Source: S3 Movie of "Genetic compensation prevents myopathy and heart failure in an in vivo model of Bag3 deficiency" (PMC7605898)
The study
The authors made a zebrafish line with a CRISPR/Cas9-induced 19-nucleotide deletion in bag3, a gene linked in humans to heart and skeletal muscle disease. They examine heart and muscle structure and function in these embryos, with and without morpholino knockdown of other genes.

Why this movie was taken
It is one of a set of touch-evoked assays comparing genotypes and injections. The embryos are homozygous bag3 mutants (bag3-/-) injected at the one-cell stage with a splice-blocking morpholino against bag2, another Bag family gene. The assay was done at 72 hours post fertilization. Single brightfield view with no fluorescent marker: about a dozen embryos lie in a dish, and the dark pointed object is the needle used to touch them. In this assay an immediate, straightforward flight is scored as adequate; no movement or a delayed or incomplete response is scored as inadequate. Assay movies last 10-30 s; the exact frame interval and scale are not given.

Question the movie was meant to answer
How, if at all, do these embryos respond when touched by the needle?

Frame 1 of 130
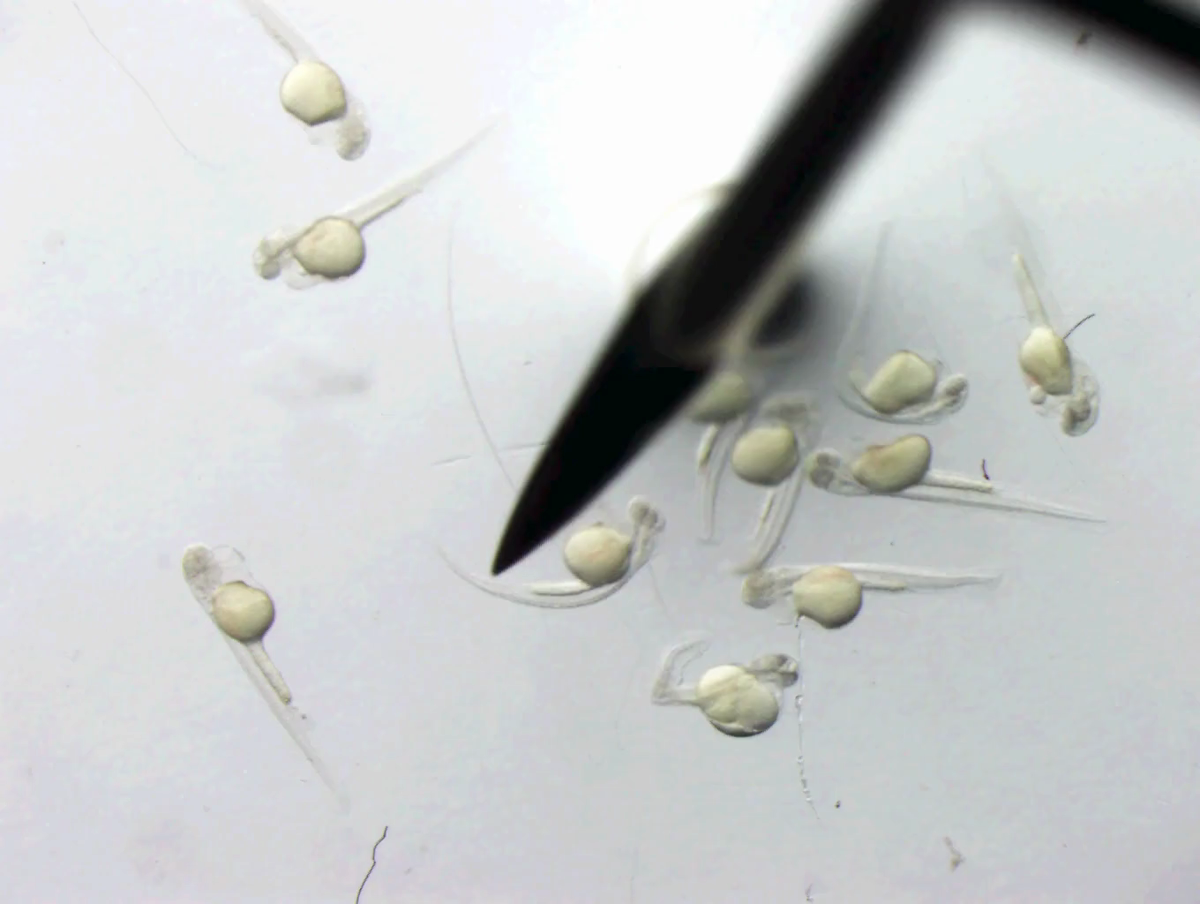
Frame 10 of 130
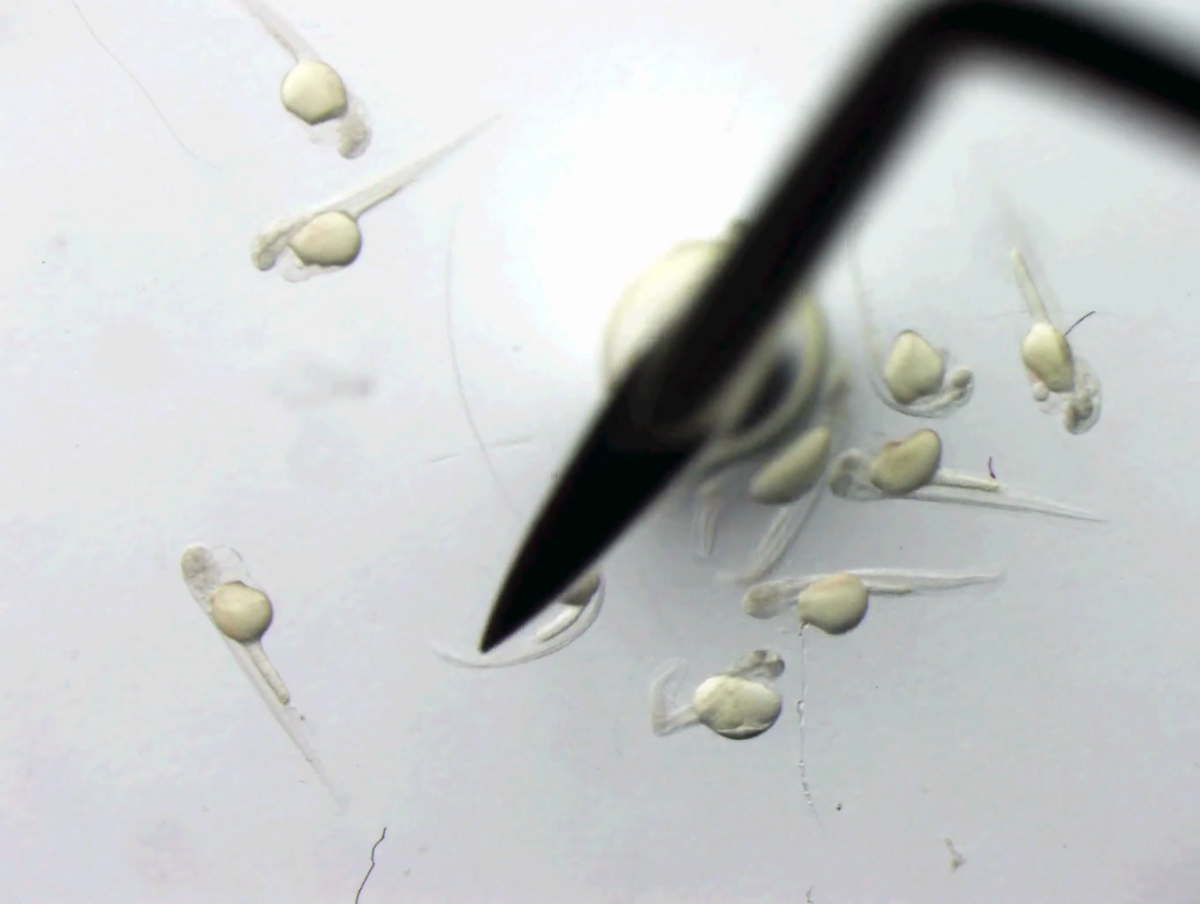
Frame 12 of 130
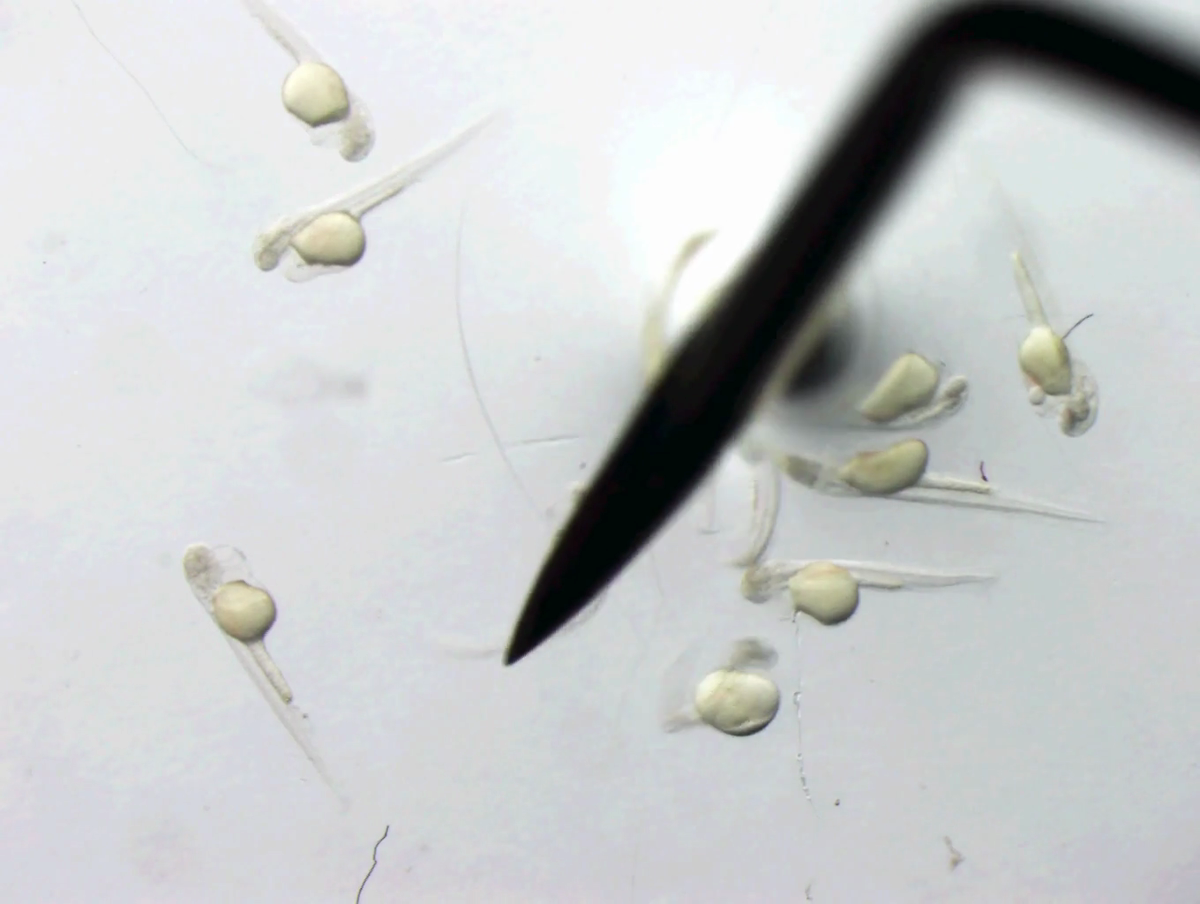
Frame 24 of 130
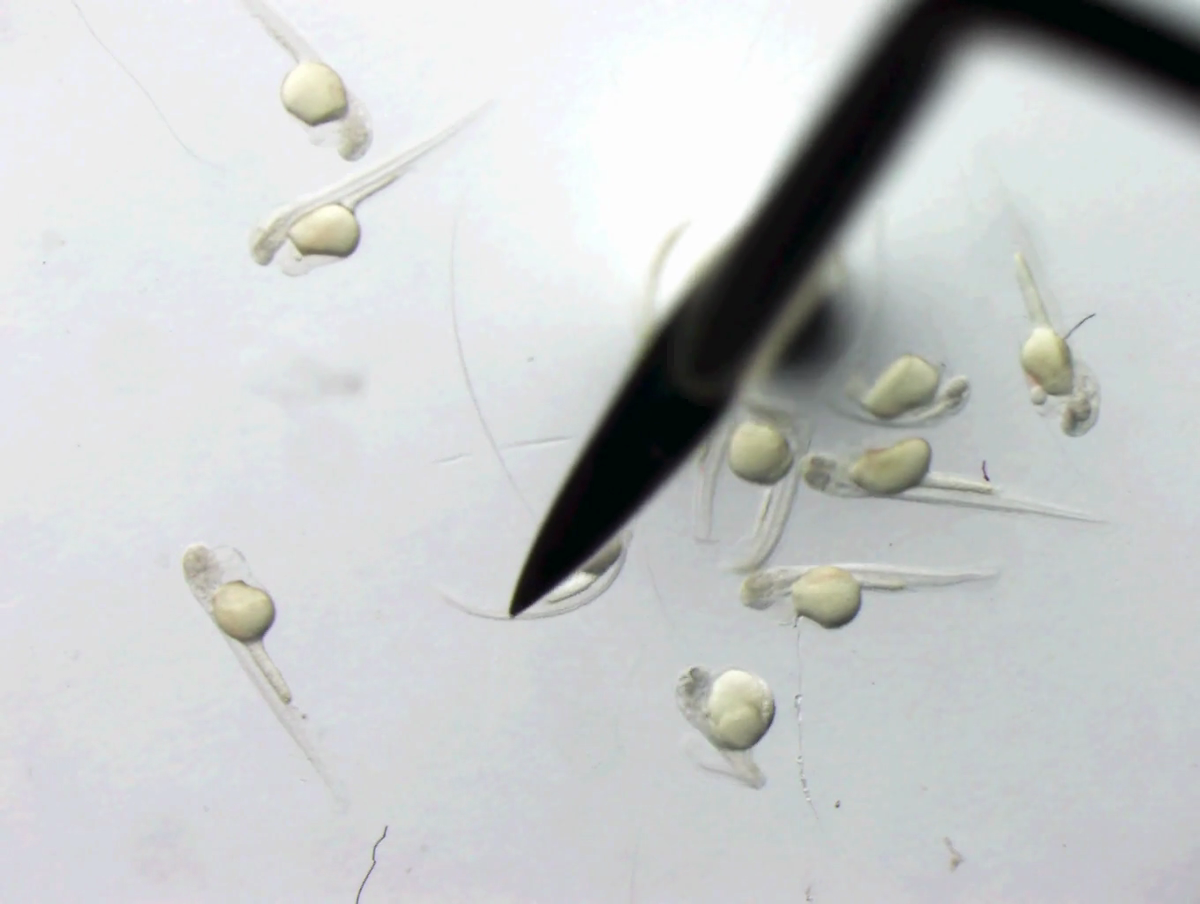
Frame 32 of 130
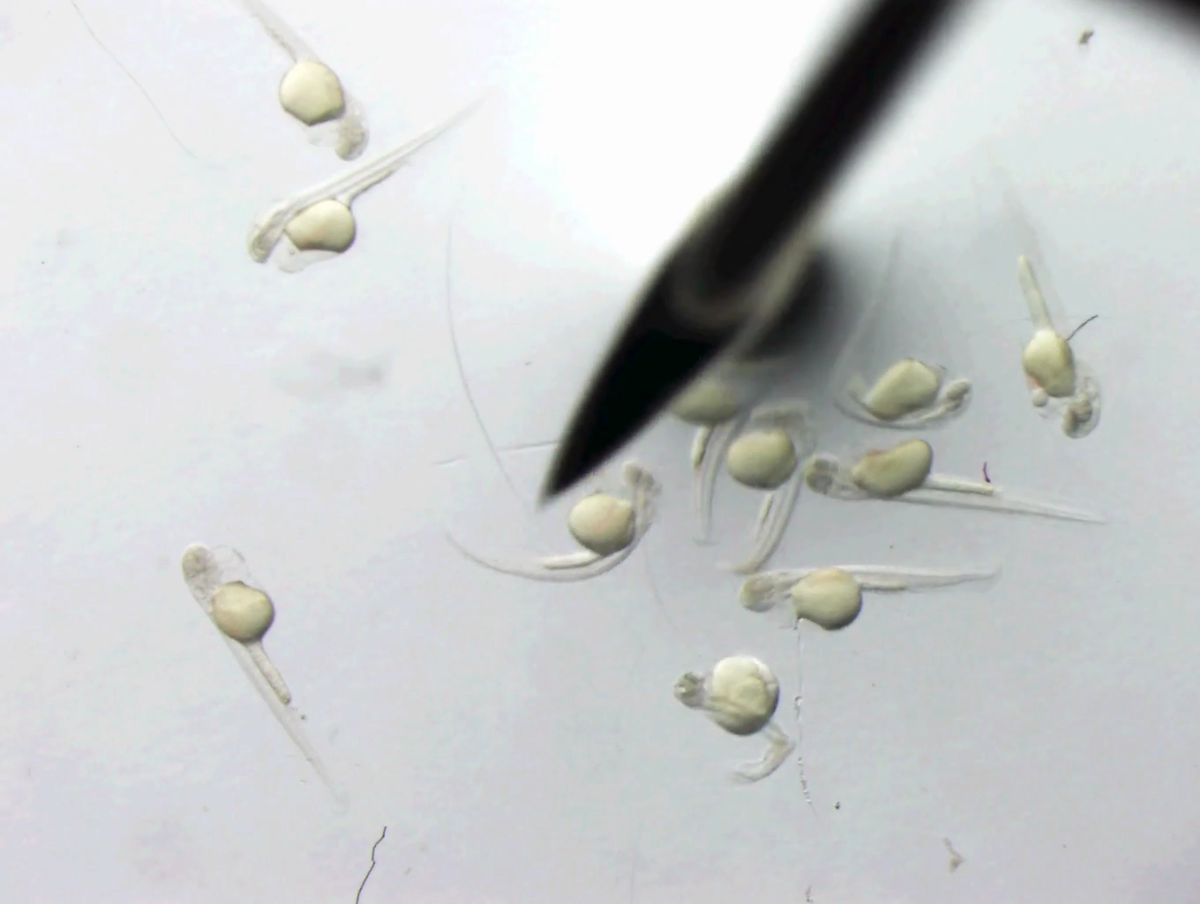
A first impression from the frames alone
Repeated untouched twitches turn one embryo about one and a half times round its yolk, always in the same sense. Seen: the head lies on one side of the yolk at frame 1, opposite by about 32, back near its starting side by about 85-96, and opposite again by 126-127, with no reversal in the sampled frames. The yolk moves only a little. The turning comes in jumps separated by pauses, with smears or flings near 12, 17, 28, 43, 65, 74, 90, 105, 119 and 125. Neighbours do not turn, so a shared current is unlikely. Known: younger embryos coil spontaneously through a spinal pacemaker, normally on alternating sides, and this has normally faded by 72 h. Inference: either an immature or disinhibited spinal circuit fires in bursts, or one side contracts more strongly. Alternatively, both sides fire and the bent tail converts every burst into the same turn. Loss of touch-evoked swimming alongside frequent spontaneous firing would point to a circuit or developmental defect as well as weak muscle.

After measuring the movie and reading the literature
One malformed embryo turns only one way
One malformed zebrafish embryo in a touch-test movie twitches repeatedly without being touched and ends every bout turned further the same way, for almost one and a half turns, possibly because its hooked tail makes every twitch push the same way.

What cannot be tested comes first. The movie has one such embryo, no embryo hooked the other way, no muscle or nerve recording and no known frame interval. It can show that the embryo turns, not why.

The turning is real. One embryo steps round its yolk by 515 degrees, 1.43 turns counter-clockwise. Between 17 rests, 16 of 16 net steps have the same sign, although one of 5 degrees is at the limit of measurement. The embryo changes shape in 44 of 129 successive frame pairs; three unoccluded neighbours do so in 0 of 129 each and turn by 5 degrees or less (registration weak for one). The needle tip stays at least 100 pixels away, and step size is unrelated to its speed, although 3 of 16 steps fall on fast needle moves. Independent registration agreed in 3 of 6 pairs and failed in 3 where posture differed.

The claim of no reversal is too strong. In 7 of 16 steps the head first swings back by 10-30 degrees, and in 6 of those 7 the hooked tail is visibly opened. In the other 9 the embryo turns with no backward swing. The two kinds end in the same net sense, which fits a bent tail acting as a ratchet, the last of the first reader's options. I put it at about 60%. The 9 of 16 direct steps fit one-sided contraction just as well, and opening of the hook may be elastic; I give that rival about 28%.

The embryo is plainly malformed, with a short body, right-angled tail and irregular yolk, unlike its neighbours. None of five other touch movies sampled shows a turner, but none shows such a hook, so they do not test the mechanism.

A spinal defect is untested. Spontaneous coiling normally alternates sides and falls below 0.1 Hz by 26 hpf, so bouts at a stated 72 hpf are late. But 3 of 3 measured embryos of the same treatment do not show them, so an effect of Bag loss is not supported; malformation or delay is enough.

The paper reports weak muscle and a 21% adequate touch response for this group and confirms the bag2 splice change. I found no mention of turning. Nearest opened work is PMC4925712; only the one-way rotation of a single hooked embryo is left as new, and circling in curved larvae is known (abstract).

Decisive test: film undisturbed embryos hooked left and right at high speed. If the hook sets the direction, opposite hooks turn oppositely; recording both sides would separate this from one-sided firing.

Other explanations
1. Contraction stronger on, or confined to, one side: about 28%. For: 9 of 16 steps have no backward swing, and several only tighten the hook. Against: 7 of 16 do swing back, with the hook opened in 6 of those 7, unless that is elastic. One-sided firing and the hook may also share a cause.
2. Immature or disinhibited spinal circuit (why it fires, compatible with either account of direction): cannot tell. For: 44 of 129 frame pairs show shape change at a stated 72 hpf. Against it as a group effect: 0 of 129 in each of three neighbours of the same treatment. General malformation or delay is enough.
3. Needle-driven flow or vibration: about 5% as cause of the turning. No relation to tip speed, neighbours do not deform. Against dismissal: 3 of 16 steps coincide with fast needle moves, and vibration as a trigger is untested.
4. Tracking or video artefact: under 1%; visible in consecutive frames.
5. Passive spin: unlikely, since turning comes with tail strokes.

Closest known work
Nearest opened: PMC4925712, review. Spontaneous coiling starts after 17 hpf, alternates sides, peaks at 0.3-1 Hz at 19 hpf, falls below 0.1 Hz by 26 hpf; shocked mutants twitch the trunk instead of swimming when touched. Same: spontaneous trunk contraction; twitching without swimming. Left as new: repeated same-sense rotation of one hooked embryo, at a stated 72 hpf.
PMC10293418 (opened): coiling assay to 48 hpf with burst peaks near 24 and 38 hpf. Same: spontaneous bursts. Differs: no rotation in the passages read.
Abstracts only: PMC4213728, curved-spine manganese-treated larvae swim in circles; PMC8685292, normal larvae keep a left or right turning bias; PMC3917250, dusp27 muscle mutants show little coiling and little touch response, a contrast. PMC7605898 (source, read).

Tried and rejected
Needle as main drive: no relation to tip speed, but 3 of 16 steps coincide with fast moves. Shared flow: 3 of 3 neighbours neither turn nor deform. Strict no-reversal: rejected, 7 of 16 steps contain a backward swing. My first wording, that most bouts show tail opening: withdrawn, it is 6 of 16. S7 embryo that re-orients: it was touched, then re-oriented slowly, so it is not counted. Registration of unlike postures: unusable in 3 of 6 pairs. Duplicated frames: none.

